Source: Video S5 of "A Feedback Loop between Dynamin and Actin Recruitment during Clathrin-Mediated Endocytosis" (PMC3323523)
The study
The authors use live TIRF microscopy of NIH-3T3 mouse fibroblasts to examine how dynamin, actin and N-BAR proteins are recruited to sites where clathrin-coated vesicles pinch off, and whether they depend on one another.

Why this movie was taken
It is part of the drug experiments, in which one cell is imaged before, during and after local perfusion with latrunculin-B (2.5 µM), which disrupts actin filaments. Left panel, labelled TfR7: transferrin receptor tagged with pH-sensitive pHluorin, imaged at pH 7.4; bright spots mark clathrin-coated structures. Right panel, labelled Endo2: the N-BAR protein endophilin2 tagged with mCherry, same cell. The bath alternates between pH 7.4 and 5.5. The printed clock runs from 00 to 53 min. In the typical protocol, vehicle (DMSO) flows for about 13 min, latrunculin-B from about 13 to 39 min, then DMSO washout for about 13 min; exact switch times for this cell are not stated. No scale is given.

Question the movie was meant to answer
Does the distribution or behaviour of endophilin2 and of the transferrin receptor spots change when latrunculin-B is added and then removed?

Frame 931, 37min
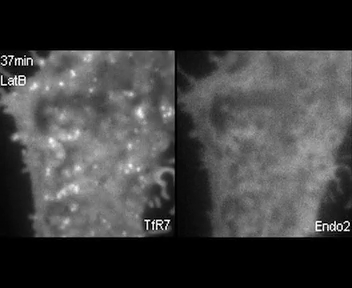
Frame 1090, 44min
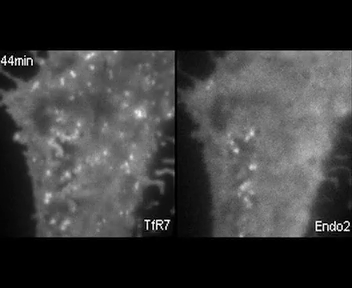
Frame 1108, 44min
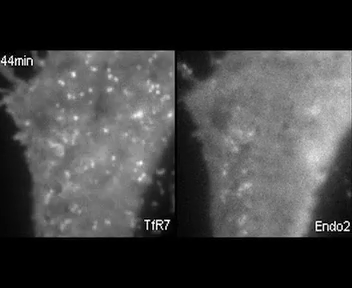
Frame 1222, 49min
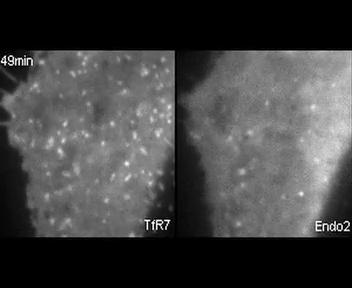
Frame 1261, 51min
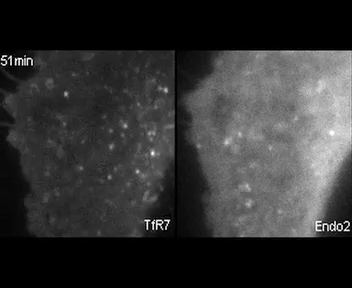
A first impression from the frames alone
Synchronous burst of endophilin2 on stalled receptor structures when latrunculin-B leaves. Frames: the endophilin2 pool has almost no sharp spots at 42 min. At 44 min, just after the LatB label goes, many spots stand together on a curved receptor row and on groups below it. They then fade in sequence over about a minute. Both the number (above the usual pre-drug count) and the speed stand out. Inference: pits held under drug may be poised just before endophilin2 binding, so that returning actin releases them as a cohort. This is more informative than simple recovery because it offers a way to synchronise a late endocytic step. Actin and scission are unlabelled.

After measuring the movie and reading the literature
Endophilin spots return as latrunculin leaves: ordinary recovery
In the one cell available, spots of the membrane-bending protein endophilin2 came back on 10 of 17 receptor structures in one region as an actin-blocking drug left, but once the choice of place and time is allowed for, they were no more synchronous than usual and gave no sign of pinching off together.

Endophilin2 gathers at the necks of clathrin-coated pits seconds before they pinch off, and needs actin to do so. In this cell latrunculin-B removed nearly all sharp endophilin2 spots, and they returned as the drug left. The first reader saw a synchronous burst and proposed a cohort of poised pits.

The test the claim most needs came out against it. When the search is allowed to choose any place and any 29-second window, the burst holds 12 new spots, the pre-drug period 13 and later washout 10. Shuffled steady-state data do as well in 20-25% of runs. My earlier regional probability of 0.009 had not allowed for that choice. The fraction of regional receptor structures gaining endophilin2, 10 of 17, lies within the 35-65% seen in later windows.

What is seen is a real, fast recovery. Regional spots rise from about 1 per frame to 13.6, with no sharpening of the receptor channel that would point to refocusing. The ten responding structures had mostly carried receptor signal throughout drug exposure. Endophilin2 tracks last about 72 seconds instead of 36, although this vanishes for the brightest spots. Outside the region 7 of 20 structures also gained endophilin2, above the later 5-20%, so the response is neither confined there nor fully at its steady level.

Release into scission is not supported. Responding structures lost no more receptor than the others: 4 of 17 against 10 of 20 lost over half. Individual scissions cannot be scored, because the movie has no pH 5.5 panel. Actin is unlabelled, so its return is inferred from one lifeact cell. Time since drug removal is unknown: the usual switch is near 39 min, the label goes at 43 min, and spots begin rising slightly before it.

No second endophilin2 cell is available. Dynamin(T65A) recovers as a ramp, GAK rises weakly, and wild-type dynamin is unreadable.

The source paper already reports that endophilin2 recruitment resumes on washout (Fig 6). Its electron microscopy shows omega pits accumulating and tubulated pits vanishing in latrunculin, which keeps a poised stage plausible. In the nearest independent paper, washing out an Arp2/3 inhibitor makes clathrin structures split and invaginate within two minutes. Little is left as new: perhaps a longer endophilin2 dwell in the first minute, in one cell. Counting endophilin2 and pH 5.5 spots over the first two washout minutes in the authors' five cells, with the logged valve time, would settle it.

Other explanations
Release of a cohort poised before endophilin2 (about 10%). For: the hit structures persisted under drug; Figure S4 shows omega pits up and tubulated pits at zero in latrunculin, and S5C the same trend in T65A cells, a plausible poised stage; longer tracks. Against: synchrony fails the scan test; hit fraction is ordinary; receptor loss is not greater at hit structures (4 of 17 lost over half their signal, against 10 of 20 not hit; ratio test P=0.47). Also 7 of 17 regional structures, and 20 of 37 overall, did not respond. Individual scission cannot be scored here without a pH 5.5 panel.
Endophilin2 on clathrin clusters that are splitting (about 5%). For: curved receptor row, longer dwell. Against: structure not resolved.
Focus, display or re-adhesion artefact (about 3%). For: Endo2 background rises from 111 to 128 by frame 1108. Against: it lags the spots and is larger outside the region.
Perfusion switch itself: drug addition near frame 337 gave loss, not a burst. A vehicle-only switch and Arp2/3 block at washout cannot be run.

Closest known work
PMC3323523 (source, opened): reports loss and resumption of endophilin2 recruitment in these experiments. Only a minute-scale time course would be left, and mine shows ordinary recovery.
PMC9576739 (nearest independent paper; passages opened): CK-666 leaves large flat clathrin structures; washout restores branched actin in 30 s and structures split and invaginate within 2 min. Same: clathrin structures resume when actin returns, minute scale. Differs: other drug, PtK2 cells, endophilin not in the passages read.
PMC4161027 (passages opened): epsin triple knockout stalls pits early with endophilin 2 diffuse. Differs: genetic, no release in the passage read.
PMC3801443 (passages opened): latrunculin-B lowers EGFR uptake; no washout found.
PMC3062526: search listing only, not opened.

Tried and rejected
Synchrony by regional Poisson test (P=0.009): withdrawn after the scan-corrected test (P=0.25 and 0.20).
Cohort scission from receptor loss: came out against. Site-averaged receptor contrast fell alike at 17 burst and 42 control sites.
Exclusive response of the region: narrowed; 7 of 20 structures outside were also hit.
Low-contrast spot count: mottle.
Focus or gain step: rejected.
GAK repeat: bright group seen by eye, counts 6.2 late in drug to about 13, against pre-drug 10.8 (max 19); no burst.
Dynamin T65A: gradual ramp. Dynamin WT: 3.2 spots before and in drug, no contrast.
Label as switch mark: unreliable.

